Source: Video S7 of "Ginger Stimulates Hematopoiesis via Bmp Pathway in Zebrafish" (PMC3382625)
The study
The authors treat transgenic zebrafish embryos with ginger extract or its component 10-gingerol and test whether and how these affect blood formation, both in normal embryos and in embryos given phenylhydrazine, a chemical used to induce hemolytic anemia. Circulating cells are counted from short videos of the caudal artery, the part of the dorsal aorta in the tail beyond the proctodeum.

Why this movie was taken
It is the normal control at 3 days post-fertilization (dpf), for comparison with a phenylhydrazine-treated embryo of the same age. The embryo carries Tg(gata1:dsRed), which labels erythroid cells (red blood cells and their progenitors); the signal is shown here in grey, as a single panel with no labels. Embryos were anaesthetised in tricaine and filmed with a fluorescence macroscope and high-speed camera. 100 frames, 40 frames per second, 2.5 s in total. No scale bar; the paper's counting field is 327 x 246 µm, probably but not explicitly the field here. Orientation is not stated.

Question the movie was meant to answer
In a normal embryo at 3 dpf, are labelled cells present in the filmed tail region, where, and do they move?

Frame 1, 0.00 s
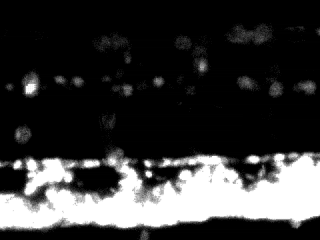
This is the trunk circulation of the tail, where blood normally leaves the heart through the dorsal aorta, runs tailward in the caudal artery and returns through the caudal vein. In zebrafish at 3 dpf, most circulating red cells are still primitive erythrocytes. Between artery and vein lies the caudal hematopoietic tissue, a venous plexus where stem and progenitor cells lodge and expand. Gata1:dsRed marks the erythroid lineage, so this untreated embryo sets the baseline of red cell supply and flow against which phenylhydrazine, which lyses red cells, will be judged.

Erythroid cells are abundant here. They form a narrow file, one or two cells wide, which is probably the caudal artery, and a much broader, saturated mass beyond it, probably the caudal vein with the hematopoietic tissue. Irregular clusters bridge the two around unlabelled gaps, as expected of a plexus and its tissue pillars. Saturation hides individual cells in the mass, so they cannot be counted there.

The dark zone on the artery's other side is probably notochord, making that side dorsal. The dim, scattered cells beyond it could be red cells in smaller vessels or off-target reporter expression, for example in spinal neurons. A single frame cannot show which cells are flowing and which are lodged.

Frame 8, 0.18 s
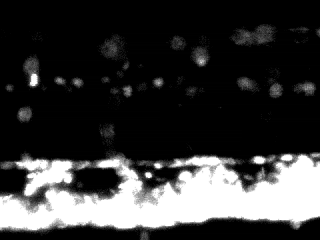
The embryo's circulation is now visibly live: red cells advance along the caudal artery, most of them by about one cell length or less, and move roughly three times faster late in the interval than at the start. This is probably the pressure pulse of a heartbeat arriving. The direction of this arterial flow should be tailward.

Intersegmental vessels account for some of the dim cells in the dorsal trunk. In one vessel, cells climb away from the artery in single file, and another starts to bulge out of the arterial wall at its base, as expected of an intersegmental artery. In a neighbouring vessel, a faint cell descends and another at the base merges into the labelled mass, fitting a vein returning blood to the caudal vein.

The mid-dorsal row barely moves, favouring off-target expression in neurons over circulating blood. Most bridging clusters also hold position, consistent with lodged cells, but the one beneath the vein already shifts slightly, so it may carry some of the vein's outflow. Saturation hides the interior of the venous mass, yet irregularities along its ventral edge creep the opposite way to the artery, as expected of venous return.

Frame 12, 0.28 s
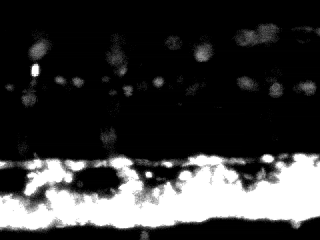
The arterial pulse seems to be just past its peak. Red cells in the caudal artery keep moving the same way, roughly two cell lengths or less, with some slowing near the intersegmental artery. Inside that vessel the climbing cells slow too, as expected when driving pressure falls between heartbeats.

The cell that was bulging from the arterial wall has now left the file and climbs into the intersegmental artery, which supports that reading. In the neighbouring vein, cells at several heights descend slowly without matching slowing, probably because the small vessels damp the pulse. Near the dorsal edge, the leading cell from the artery bends toward this vein, and another dim cell drifts toward it from the opposite side. The dorsal longitudinal vessel, which links intersegmental vessels in zebrafish, probably completes this loop.

The mid-dorsal row stays put, and a single bright cell beneath the artery holds its place while an arterial cell passes, so it is probably lodged.

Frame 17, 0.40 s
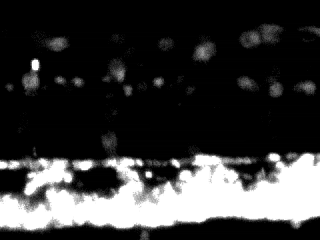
[0.40 s] The pulse is easing: red cells in the caudal artery now advance only about a cell length or less, in the same direction, but never stop, so flow persists as driving pressure falls.

In the intersegmental artery, dim cells keep climbing and the leading one travels along the dorsal longitudinal vessel toward the neighbouring vein. The compact bright cell lags, and the follower nearly reaches it. It may be dragging on the wall or lie in another plane. At the vessel's base, a thin labelled sliver lengthens from the artery, probably another red cell squeezing into the narrow entrance. The vein's cells still descend.

A faint signal also emerges from the artery farther along. Above it, dorsal cells drift apart, one toward the known vein and others away, suggesting a second intersegmental artery feeds the dorsal vessel there.

The mid-dorsal row and the lodged cell beneath the artery stay put.

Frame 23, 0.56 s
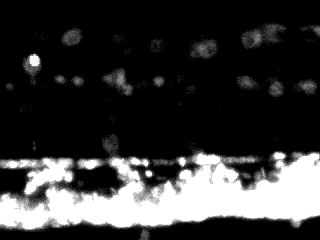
The arterial pulse is now running down: red cells in the caudal artery creep forward by only about half a cell length, slowing further toward the end of the interval. Recoil of the stretched arterial wall probably sustains this residual flow between heartbeats.

The intersegmental artery does not mirror that slowing. The dim follower climbs steadily by about a cell length, outpacing the arterial cells. As it rises it uncovers a stationary mid-dorsal spot at its trailing side, so the apparent teardrop tail is that spot and not the cell stretching. The follower now overlaps the compact bright cell, which rises only slightly, so the two are probably at different depths or side by side rather than in strict single file. The leading cell continues along the dorsal longitudinal vessel, and the sliver at the vessel's base has inched away from the artery.

In the vein, the upper cell descends into the level of the stationary mid-dorsal row, while the one near its base barely sinks. Another dorsal cell still approaches from the opposite side. The mid-dorsal row and lodged cell stay put.

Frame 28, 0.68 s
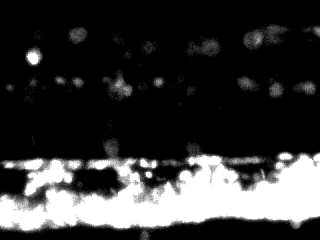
The next arterial pulse appears to be arriving. Red cells in the caudal artery creep at first, then speed up from about the middle of the interval, advancing by roughly one cell length overall. The previous acceleration came about half a second earlier, so if each marks a heartbeat, the rate is near two per second, plausible for an anaesthetised embryo at this age.

In the intersegmental artery, the dim follower has risen until it is almost superimposed on the compact bright cell, and both edge upward, while the mid-dorsal spot it passed now stands clearly apart below. A third, very faint cell climbs below them.

The vein's upper cell sinks past the mid-dorsal row. Farther along the artery, a dim cell becomes distinct above the wall, while two cells above it separate in the dorsal vessel, strengthening the case for a second intersegmental artery. The lodged cell still holds.

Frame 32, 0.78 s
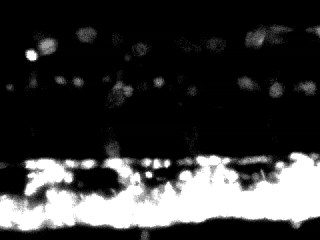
The new arterial pulse is now driving the whole file. Red cells in the caudal artery advance by one to two cell lengths, farther than in the previous interval and without a stop. Those nearest the inflow travel farthest and close up on the cells ahead, perhaps because cells near the vessel axis outrun those near the wall. Behind them comes a nearly cell-free stretch of artery, so red cells arrive in uneven batches.

The dim follower slides past the compact bright cell and turns into the dorsal longitudinal vessel, behind the leading cell. The bright cell barely moves, so it is not blocking the lumen; it is probably stuck to the wall or in another plane. The very faint cell still climbs below.

In the vein, the upper cell keeps sinking while the basal one hardly moves, and another cell nears from the opposite side. The dim cell farther along the artery climbs away as dorsal cells above it part, strongly supporting a second intersegmental artery. The mid-dorsal row and lodged cell stay fixed.

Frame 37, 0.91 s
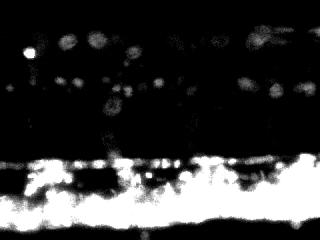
The second arterial pulse is easing. Red cells in the caudal artery still advance together, but by only about one cell length and more slowly than in the preceding interval. A dim, loosely resolved file now refills the nearly cell-free stretch at the inflow, supporting uneven red cell delivery.

The dim follower, now in the dorsal longitudinal vessel, moves quickly at first and then slows, so some pulsatility probably survives that far along the intersegmental route. It gains on the leading cell, which is beginning to bend ventrally toward the vein. The cell from the opposite side bends the same way, as if both streams drain into that vein.

Within the vein, the upper cell descends clear of the mid-dorsal row, while the basal cell, nearly still before, sinks into the labelled mass. The very faint cell climbs past a mid-dorsal spot, and another dim cell rises in the putative second intersegmental artery. The compact bright cell creeps only slightly upward; the mid-dorsal row and lodged cell remain fixed.

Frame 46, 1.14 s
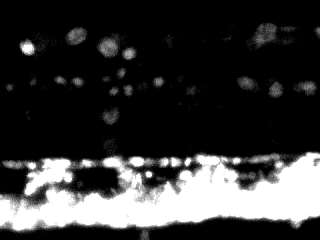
The arterial pulse is running down again. Red cells in the caudal artery advance roughly one cell length over a longer interval than before, with most movement early and only a creep at the end, but flow never reverses. In the dorsal longitudinal vessel, the dim follower slows too, strengthening the evidence that pulsatility reaches this vessel.

The two dorsal streams now visibly converge on the vein: the leading cell curves ventrally while the cell from the opposite side edges in beside it. Ahead of them a small dim cell descends, drawing out and then becoming compact, perhaps as it deforms or turns at the junction. Lower down, the upper venous cell and the faint cell below it sink, and the basal cell finishes merging into the labelled mass, supporting venous return.

The compact bright cell creeps upward by about half its diameter, so firm attachment to the wall looks less likely than dragging or slow flow. The mid-dorsal row and lodged cell remain fixed.

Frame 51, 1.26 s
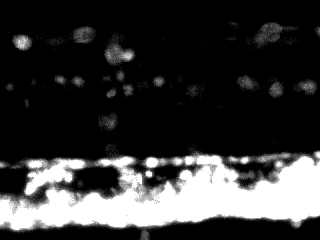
A third arterial pulse is probably arriving. Red cells in the caudal artery are already leaving their lull as the interval opens, and they speed up steadily until they move nearly twice as fast at its end, advancing a little more than one cell length upstream and about half as far beyond the second intersegmental artery. With similar accelerations spaced just over half a second apart, this strengthens the estimate of nearly two heartbeats per second.

The compact bright cell finally moves dorsally and away from the vein, speeding up with the artery, while the dim follower continues toward the vein. The two are probably taking opposite branches of the dorsal longitudinal vessel; firm attachment can now be ruled out. A thin labelled sliver climbs below them, so the intersegmental artery is still being fed.

At the top of the vein, the leading cell descends until it overlaps the cell from the opposite side, which barely advances, perhaps because the narrow junction admits cells one at a time. Venous cells below keep sinking. The mid-dorsal row and lodged cell stay fixed.

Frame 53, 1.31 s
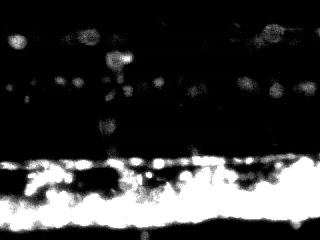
The third arterial pulse is now near its peak. Red cells in the caudal artery advance steadily by roughly half a cell length or more in only about 0.05 s, which is clearly faster than at the start of the previous interval, and more cells enter from the inflow side. Near the vein, two cells that had overlapped in the file separate as the leading one pulls slightly ahead.

The compact bright cell and the dim follower move apart in opposite directions at similar speeds, supporting the idea of two branches of the dorsal longitudinal vessel. The thin sliver climbs behind them.

At the top of the vein, the leading cell sinks, and its neighbour from the opposite side now edges ventrally beside it, so a strict one-at-a-time junction looks less likely. The venous cells below also descend. The mid-dorsal row and lodged cell show no flow.

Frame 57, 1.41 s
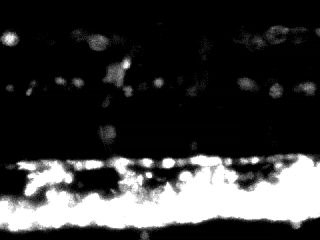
The third arterial pulse is still driving flow but is probably past its fastest phase: red cells in the caudal artery advance together by nearly one cell length in 0.1 s, somewhat slower than just before. At the inflow, a stretch with only dim signal follows the last bright cells, so another gap in the uneven red cell supply is arriving.

A dim red cell separates from the arterial wall and starts up the second intersegmental artery, showing directly that this vessel is fed from the artery. In the first, the sliver keeps climbing.

At the top of the vein, the leading cell sinks by about half its diameter while its brighter neighbour swings from lying along the dorsal vessel to pointing down the vein, so both streams drain there. The leading cell's angular outline probably reflects overlap with stationary mid-dorsal spots rather than deformation. Lower cells descend too, and the faint basal one merges into the labelled mass. The mid-dorsal row and lodged cell remain fixed.

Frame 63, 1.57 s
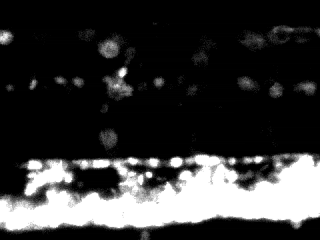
The third arterial pulse is running down. Red cells in the caudal artery advance by less than one cell length in about 0.16 s, slowing toward the end without stopping or reversing. The sparsely filled stretch has now moved in from the inflow side, confirming that red cells arrive in uneven batches.

The intersegmental loop keeps draining. The leading cell sinks by most of its diameter down the vein, outpacing the arterial cells, and overlaps the mid-dorsal row. Fixed spots show through it, supporting overlap rather than deformation as the cause of its angular outline. Its brighter neighbour follows it down with a faint cell behind, while the dim follower bends ventrally with another dim cell trailing. Lower venous cells sink less.

The compact bright cell continues along the opposite branch and begins to leave the field. The sliver climbs level with the mid-dorsal row. In the second intersegmental artery, the newly entered cell fades as it rises, probably leaving focus. The mid-dorsal row and lodged cell remain fixed.

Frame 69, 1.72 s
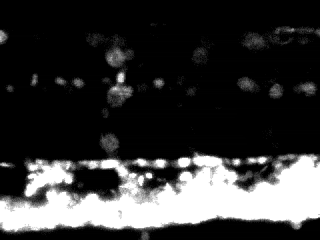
A fourth arterial pulse is probably arriving. Red cells in the caudal artery creep through most of this interval, then jump forward in its last moments, advancing a little over half a cell length overall, while a streak of labelled cells enters the sparse inflow stretch. This again falls about half a second after the last acceleration, supporting nearly two heartbeats per second.

The intersegmental loop drains through the arterial lull without a matching pause, as expected if narrow vessels damp the pulse. The dim follower turns fully into the top of the vein, moving about half its diameter, with another dim cell trailing. Ahead of it, the brighter neighbour swings upright as it descends, probably aligning with the vessel. The leading cell sinks far enough to uncover a fixed mid-dorsal spot, confirming overlap. Lower venous cells also sink, and the sliver keeps climbing.

The compact bright cell has almost left the field. The mid-dorsal row and lodged cell stay fixed.

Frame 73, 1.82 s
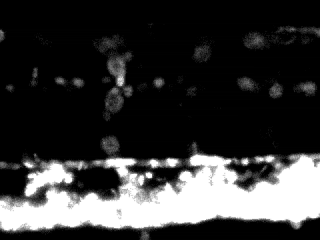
The fourth arterial pulse is now under way: red cells in the caudal artery advance steadily by about one cell length in 0.1 s. Those near the inflow travel farthest, so the leading streak closes on the file ahead while a dim file fills in behind it.

The pulse also feeds the side branches. A labelled projection lengthens from the wall into the second intersegmental artery, and a smaller one appears at the base of the first, both probably red cells entering. The sliver climbs far enough to uncover a fixed mid-dorsal spot.

In the vein, the dim follower descends about twice as far as its narrow, bright neighbour and begins to overlap it. The neighbour may be a flattened red cell seen edge-on, which would explain why it looks both thin and bright. The leading cell clears most of the mid-dorsal row and now looks smoothly oval, while lower cells sink only slightly. Another dim cell approaches along the dorsal vessel. The mid-dorsal row and lodged cell stay fixed.

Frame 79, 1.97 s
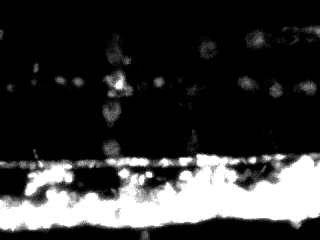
The fourth arterial pulse is waning. Red cells in the caudal artery advance by about one cell length in 0.15 s, moving roughly twice as fast at the start as at the end, without stopping.

The pulse has pushed a red cell into the second intersegmental artery: the projection at its base lengthens into a dim wedge and its tip climbs, probably as the cell squeezes through the narrow entrance. Above, a dim cell moves along the dorsal vessel away from the known vein, so this artery probably supplies another outlet too. The first artery's sliver keeps climbing.

In the vein, the dim follower slides over its slower, narrow neighbour, and their signals add where they overlap among the fixed mid-dorsal spots. They are therefore probably side by side or at different depths. The leading cell clears the row; its new tapered end is probably the faint cell below being overtaken, not deformation. The basal cell sinks less, while another dim cell turns from the dorsal vessel into the vein's top. The mid-dorsal row and lodged cell stay fixed.

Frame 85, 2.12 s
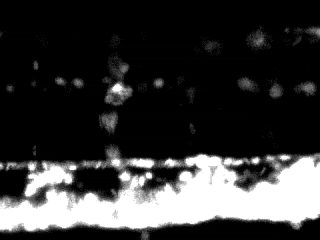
The circulation is in the trough between pulses. Red cells in the caudal artery creep forward by only about half a cell length or less in 0.15 s, without stopping or reversing. No fifth acceleration has appeared yet, consistent with the roughly half-second beat.

The intersegmental vessels keep working through this lull. In the second artery, the wedge pulls free of the caudal artery and its cell climbs as a narrow streak, confirming entry. At the base of the first artery, the small projection also detaches and rises, while the sliver higher up keeps climbing.

In the vein, the dim follower has now slid past its slow, bright, narrow neighbour and emerges below it, showing that the neighbour does not block the lumen. The next dim cell descends by most of its diameter, with a very faint one behind. The leading cell's taper travels with it rather than shrinking, which weakens the overtaking explanation and makes a real shape change possible. The basal cell starts to overlap the arterial file as it sinks, probably crossing it at another depth to reach the caudal vein. The mid-dorsal row and lodged cell stay fixed.

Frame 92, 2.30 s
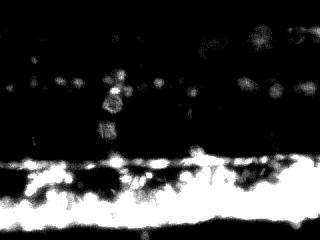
The fifth arterial pulse arrives within this interval. Red cells in the caudal artery creep at first, then speed up from about 2.2 s, advancing roughly one cell length overall. This repeats the roughly half-second beat.

The surge again feeds the second intersegmental artery: a red cell bulges from the arterial wall at its base near the end, while the earlier streak climbs higher. The cell above rises little, so the streak gains on it. In the first artery, the small lower cell and the sliver climb slowly.

In the vein, the basal cell sinks into the arterial file, where their overlap brightens, supporting passage across it at another depth. The leading cell descends and its taper becomes blunt, so the taper was transient. The dim follower separates from its slow, bright neighbour and looks ring-like, possibly because its nucleus contains less dsRed. Behind them, another small cell descends among the mid-dorsal spots, which stay fixed, as does the lodged cell.

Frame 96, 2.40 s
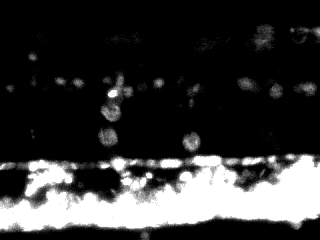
The fifth arterial pulse is just past its peak. Red cells in the caudal artery advance by up to about one cell length, faster in the first half of the interval, and those nearest the inflow travel farthest.

The pulse has delivered another red cell to the second intersegmental artery. The bulge detaches from the caudal artery and climbs steadily as a round cell, with a narrow streak rising ahead of it. Because this cell enters without visible squeezing, my earlier idea of a tight entrance looks weaker; the previous wedge may have been a flattened cell seen obliquely. Its dim centre resembles the dim follower's, consistent with reduced dsRed in the nucleus. Both cells in the first artery also climb.

In the vein, the follower sinks faster than the leading cell below and the narrow bright cell above. At the base, an arterial cell emerges from the bright overlap while the overlap barely shifts, supporting separate depths. The mid-dorsal row and lodged cell stay fixed.

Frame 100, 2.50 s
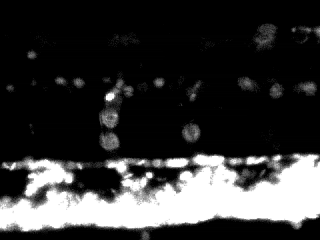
The fifth arterial pulse is easing. Red cells in the caudal artery advance by only about a third of the diameter of the round cells in the side vessels, slowing slightly and never stopping.

The round cell in the second intersegmental artery climbs steadily by about half its diameter, outpacing the arterial file, while the streak ahead overlaps a fixed mid-dorsal spot. In the vein, the follower sinks faster than the leading cell and almost touches it, so the downstream cell may be nearing a slower stretch. The narrow bright cell still lags, with the small cell behind slanting toward it.

At the vein's base, the bright cell begins to emerge on the ventral side of the arterial file, strengthening the case that it crosses at another depth toward the caudal vein. The mid-dorsal row and lodged cell remain fixed, so this normal embryo contains both circulating and stationary labelled cells. Saturation conceals the interior of the venous mass, but its ventral edge keeps creeping opposite to the arterial flow, as expected of blood returning toward the heart.

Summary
The heart drives red cells through the caudal artery in pulses. Speed peaks near 0.21, 0.72, 1.28, 1.75 and 2.29 s, about 1.9 beats per second. It falls roughly fivefold between beats but never stops or reverses, probably because the stretched arterial wall recoils. If the field is 327 µm wide, cells move at about 30 to 150 µm/s. Red cells arrive in uneven batches and travel about a third slower beyond the second intersegmental artery, perhaps because side branches draw off blood there.

Some cells leave for intersegmental arteries, climb to the dorsal longitudinal vessel and descend an intersegmental vein. One bright cell climbed from 0 s, moved away from that vein by 1.26 s and was leaving from 1.57 s. Two streams converged on the vein from about 1.14 s, and its basal cell crossed the artery's level by 2.30-2.50 s. The second intersegmental artery took in a red cell around each of the last four pulses (0.68, 1.34, 1.82-1.97 and 2.35 s). The pulse is damped but still detectable in the dorsal vessel and vein.

The ventral mass is probably caudal vein and hematopoietic tissue, where lodged and flowing cells lie together. Its ventral edge creeps opposite to the artery throughout, fitting venous return.

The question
Yes: labelled cells are abundant and many move. They flow in the caudal artery and through intersegmental and dorsal vessels, as 0.68, 1.31, 1.82 and 2.50 s show. A mid-dorsal row, a cell beneath the artery and most bridging clusters keep their places; the cluster beneath the vein changes shape, so it probably carries moving cells.

The movie answers presence and arterial and intersegmental movement clearly, but the venous mass only partly: saturation hides its interior, although its edge streams and a small dim gap drifts the same way between about 1.6 and 2.3 s. Vessel identities are inferred. In the study's phenylhydrazine-treated embryo of the same age, no moving arterial file is seen, while a mid-dorsal row and a broad, largely still ventral mass remain. That fits loss of circulating red cells, but it compares single embryos.

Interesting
1. Some labelled cells stay lodged beside fast flow. They could be erythroid progenitors in the hematopoietic niche, stalled red cells or labelled cells outside vessels. Immobility over 2.5 s is certain; identity is not. A kdrl:GFP vessel reporter, a progenitor marker such as cd41:GFP and hours of imaging would separate these.

2. The mid-dorsal row never moves and a similar row persists after phenylhydrazine, so it is very unlikely to be circulating blood. It is probably reporter expression in ventral spinal neurons: another gata1 transgene, Tg(-8.1gata1:gata1-EGFP), labels the Kolmer-Agduhr and some V2b neurons there (PMC5884927). A neuronal reporter would test this. If confirmed, any count outside the artery should exclude it.

3. Circulating cells differ in brightness and speed: compact bright cells lag while dim, ring-like cells pass them. Flattened red cells seen edge-on near the wall could explain both, but so could different maturity or dsRed content. The difference is clear and its cause uncertain. Fast volumetric imaging with a nuclear label would reveal shape and depth; sorting by dsRed level and staining would assess maturity.

